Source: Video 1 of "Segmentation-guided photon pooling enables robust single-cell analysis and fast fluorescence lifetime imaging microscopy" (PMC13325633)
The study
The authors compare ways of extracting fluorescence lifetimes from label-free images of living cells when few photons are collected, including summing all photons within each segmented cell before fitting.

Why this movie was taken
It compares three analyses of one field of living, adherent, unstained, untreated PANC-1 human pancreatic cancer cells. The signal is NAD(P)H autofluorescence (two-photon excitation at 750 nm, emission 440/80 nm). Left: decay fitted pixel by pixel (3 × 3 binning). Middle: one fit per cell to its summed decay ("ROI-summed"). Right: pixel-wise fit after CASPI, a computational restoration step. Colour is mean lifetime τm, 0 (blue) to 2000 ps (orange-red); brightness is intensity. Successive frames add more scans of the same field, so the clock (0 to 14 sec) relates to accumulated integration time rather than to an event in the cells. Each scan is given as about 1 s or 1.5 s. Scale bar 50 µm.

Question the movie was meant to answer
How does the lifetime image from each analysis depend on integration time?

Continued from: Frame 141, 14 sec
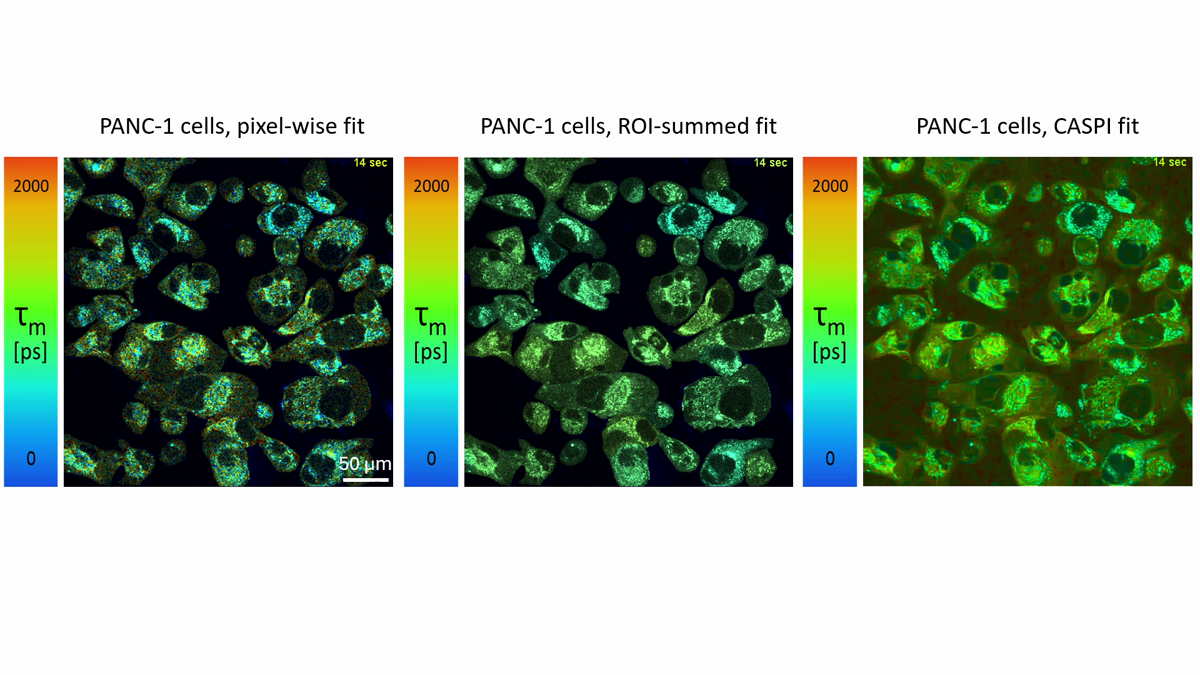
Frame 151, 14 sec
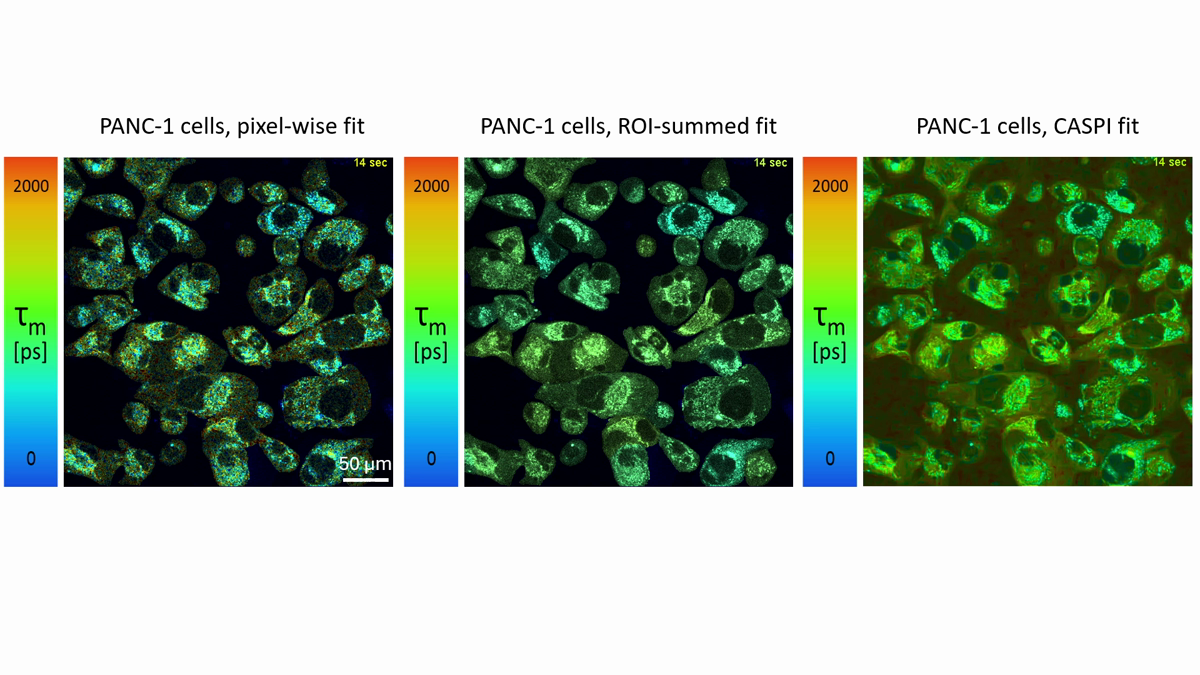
The cells show no change here: the clock stays at 14 sec and no cell's outline, organelle texture or pooled lifetime visibly differs. With no sign of added scans, this is probably the same accumulated image held on screen, so it is not fresh evidence that NAD(P)H metabolism stayed steady.

The final map also bears on variation between cells. Short- and longer-lived cells can be direct neighbours: near the bottom of the field, a bright, short-lived cell (about 0.75 ns pooled) touches a smaller one at about 0.95 ns, and all three analyses keep that order. Both sit in the same medium, so a broad nutrient or oxygen gradient is unlikely to explain the contrast. Differences inside the cells, such as cell-cycle stage, enzyme levels or mitochondrial content, are more plausible, though none was measured, and the smaller cell, with fewer photons to pool, has the less certain value.

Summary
Living PANC-1 cells fluoresce through NADH and NADPH, the electron carriers linking glycolysis, respiration and biosynthesis. From other work, free NAD(P)H decays in about 0.4 ns and most enzyme-bound forms decay more slowly (PMC11357354), so mean lifetime reflects the free-to-bound balance and which enzymes do the binding. These untreated cells showed no metabolic switch. Whole-cell lifetimes already lay at about 0.5–1.3 ns at 0 sec. By 3 sec nearly all were within about 10% of their final values, which span 0.7–1.05 ns, as the extremes moved inward from both sides. Pixel-wise lifetimes started near zero, climbed steeply through 3 sec in bright perinuclear cytoplasm and levelled off there by about 8 sec, slightly below whole-cell values. Dim cytoplasm and margins climbed later, mainly after 6 sec, and stayed scattered. One steady NAD(P)H pool, sampled with more photons, explains both. Because each image sums all earlier scans, a brief late change would be diluted. Probable nuclei stayed dim and grainy, probably mitochondria-rich cytoplasm stayed in place. Differences between cells lasted through 14 sec.

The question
Partly answered. Pixel-wise lifetime depends strongly on integration time: it is implausibly short at 0 sec, mixed at 3 sec, and close to whole-cell values in bright cytoplasm by 8–12 sec, with dim regions still catching up. ROI-summed lifetime depends least. Most cells change little after 3 sec, but it gives up detail within the cell. CASPI gives intermediate cellular values from 0 sec, with a patchy texture that eases by 3 sec and finer structure by 8 sec, yet cell-free gaps keep spurious lifetimes near 1.4–1.5 ns throughout. The movie shows stability, not accuracy: at 14 sec the typical cell reads about 0.83 ns pixel-wise, 0.95 ns pooled and 1.03 ns with CASPI, and there is no reference lifetime, error estimate or photon count. Accumulated frames are not independent repeats. A large shift can be seen with this kind of whole-cell map: in another movie of the study, PMA-treated cells shorten markedly by 30–45 sec while untreated ones do not.

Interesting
First, neighbouring cells keep different lifetimes: the perinuclear-ring cell and two other bright cells read short, and the bright central pair longer, in all three analyses. They may differ in NAD(P)H binding or enzyme content. I am fairly confident in the difference, but not its cause. Independent repeat scans, then rotenone or 2-deoxyglucose with a cell-cycle reporter, would test it.

Second, one cell near the middle has bright cytoplasm wedged between at least five dark, rounded compartments, clear from 3 sec. It could be multinucleate or vacuolated. By 14 sec CASPI gives three of them about 0.8–0.87 ns, like several probable nuclei nearby, and two about 1.0 ns, which leans weakly toward nuclei. DNA, nuclear-envelope and lysosomal dyes would tell.

Third, one spread cell is roughly 90 by 65 µm, with a dark region about 35 µm wide, against about 20 µm for the probable nucleus of the ring cell. It is not alone: at least two other cells, each about 120 µm long, also have large dark regions. They could be polyploid giant cancer cells, a type linked to drug resistance (PMC13257396), or simply flattened cells. The size is clear but ploidy is a guess. DNA-content staining, three-dimensional imaging and tracking after chemotherapy would test this.

